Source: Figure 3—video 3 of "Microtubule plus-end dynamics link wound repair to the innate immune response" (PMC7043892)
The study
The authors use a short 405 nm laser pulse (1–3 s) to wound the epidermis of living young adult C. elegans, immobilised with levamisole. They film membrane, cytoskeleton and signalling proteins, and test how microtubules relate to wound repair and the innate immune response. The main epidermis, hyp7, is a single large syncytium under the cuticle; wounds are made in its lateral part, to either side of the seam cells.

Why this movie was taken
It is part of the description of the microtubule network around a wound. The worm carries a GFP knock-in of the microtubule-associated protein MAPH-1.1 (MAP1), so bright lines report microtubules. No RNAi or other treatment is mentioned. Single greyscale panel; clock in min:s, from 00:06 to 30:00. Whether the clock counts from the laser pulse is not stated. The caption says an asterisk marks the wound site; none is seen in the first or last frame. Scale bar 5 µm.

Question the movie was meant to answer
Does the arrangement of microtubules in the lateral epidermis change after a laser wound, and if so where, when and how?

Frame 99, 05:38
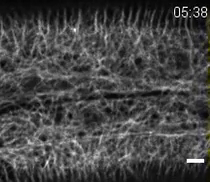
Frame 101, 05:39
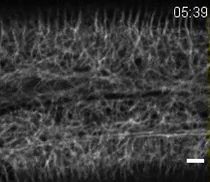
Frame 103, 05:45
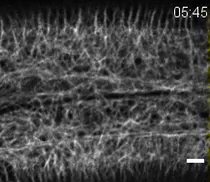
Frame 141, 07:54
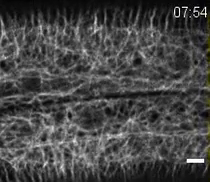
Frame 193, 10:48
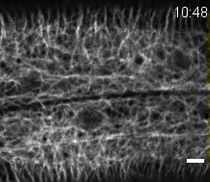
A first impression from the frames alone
The empty core resists microtubules for about 20 minutes, and the upper one fills without closing inward. Seen: a round core a little over 2 µm wide stays fixed at the upper marked site from about 05:38 to 25:00 inside an increasingly dense collar. Its signal then rises without inward narrowing, and by 30:00 it is a cluster of short segments around small gaps. The lower core is still present at 30:00. Neither site held an empty core at 00:06, so these are products of wounding. Inference: something excludes microtubules, such as packed actin, a membrane plug, coagulated material or a cuticle-attached scar, and at the upper wound it is later dissolved or overgrown. Filling without narrowing differs from a purse-string picture.

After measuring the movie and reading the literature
Microtubules fill one wound core late, without constriction
In one of two laser wounds in a single worm's skin, a spot about 2 micrometres wide stayed nearly empty of microtubules for about 20 minutes and then filled in place, whereas the other wound's core shrank gradually.

First, the limits. The claim rests on 1 of 2 wounds in one worm, 0 of 5 other movies clearly repeat it, and no depth series or second marker exists for this movie. The cause is untested.

Two laser wounds are marked by asterisks from 00:11 to 00:30, and both dark cores lie on those marks. Neither is present in the first frame.

At the upper wound, a broad dark zone collapses within about six minutes to a sharp disc. From 6 to 24 min a disc fit gives a radius of 1.0-1.35 um and a flat core signal near 0.2 of the network, while the collar brightens. From 24 to 30 min the fitted core signal rises to 0.92 and the radius does not fall (1.22 to 1.49 um). A synthetic closing hole shows that narrowing would have been seen, and none of 31 other dark spots brightened as much. Fixed thresholds do show a slow 25% narrowing from 10 to 24 min, so 'fixed' is slightly too strong.

The lower wound does not follow this. Its fitted radius halves, from 1.40 to 0.71 um, although a small dark dot remains at 30:00. The first reader's two-site wording is therefore too broad.

One artefact remains open. The upper core shifts about 1 um during the fill while nearby tissue moves under 0.2 um. Uneven filling could do this, but so could a local tilt over a lasting scar. Sharpness, nuclei and seam line stay constant, which argues against a change of the whole field.

In other movies the tubulin, EB1/actin and membrane holes narrow. The closest match is the paper's own kymograph, with EB1 inside a nearly static actin ring. The supplement, by contrast, shows a steadily shrinking EB1 radius.

The simplest reading is that the core is the irradiated patch, close to the laser spot of 1.7-2.1 um given in Methods, and that microtubules enter it last. Whether actin, membrane or scar material kept them out is not known.

The paper reports the web, two-phase closure and absence of a purse-string, but the passages read do not follow the core to its filling. Fig 3D seems to show this same lower wound under a TBB-2 label, which deserves a check. This is a modest addition to a known process.

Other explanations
(1) Local depth or tilt change over a persisting scar (about 25-30%). For: core shift of about 1 um not shared by tissue, movement at frame 471, and Methods describe stacks of 4-6 planes and Z-drift correction. Against: the rise is gradual over 5 min, no change in nuclei, seam line or sharpness, and 0 of 31 other dark spots fill as much.
(2) Inward closure seen as filling through blur (about 10% for the upper core). For: fixed-threshold radii fall, and the lower core and other movies narrow. Against: fitted radius does not fall during the fill, and a synthetic closing hole would have been detected. For the lower core this is the better description.
(3) Bleaching (under 5%). Against: the surround refills in minutes while a sharp disc lasts 20 min.
(4) A vacuole or organelle at the mark (under 5%). For: small dark holes beside the lower core. Against: both sites match the asterisks and gain collars.

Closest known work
Nearest: PMC7043892, the source (opened). Same: wound type, microtubule collar, slow late phase, EB1 entering inside the actin ring. Differs: does not measure the microtubule-free core to its filling, or contrast two wounds. 
PMC7855202 (opened at passages): review; closure by actin polymerisation without myosin, scar later than 6 h, microtubule role in closure little understood. 
PMC13762749 (opened, abstract and introduction passages only): ESCRT-III ring persisting for hours at large worm wounds; no microtubule core in the passages seen. 
PMC6636100 (not opened): actin repair in wounded HeLa cells. 
What is left as new: one timed example of a stable core filling in place at 24-30 min. Five searches found no report of it, within open titles and abstracts.

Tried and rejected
Whole-field focus change, bleaching, duplicated or dim frames and camera drift do not explain the fill. Blur-driven pseudo-filling was tested with a disc fit and a synthetic closing hole and not supported for the upper core; the fit's blur term reaches its upper limit at 24-26 and 28-30 min, so late radii are loose. Automatic tracking failed in the membrane movie, which was read by eye. The area measure is unusable before about 8 min. Ray radius in fig3-video2 is capped at 3.33 um.

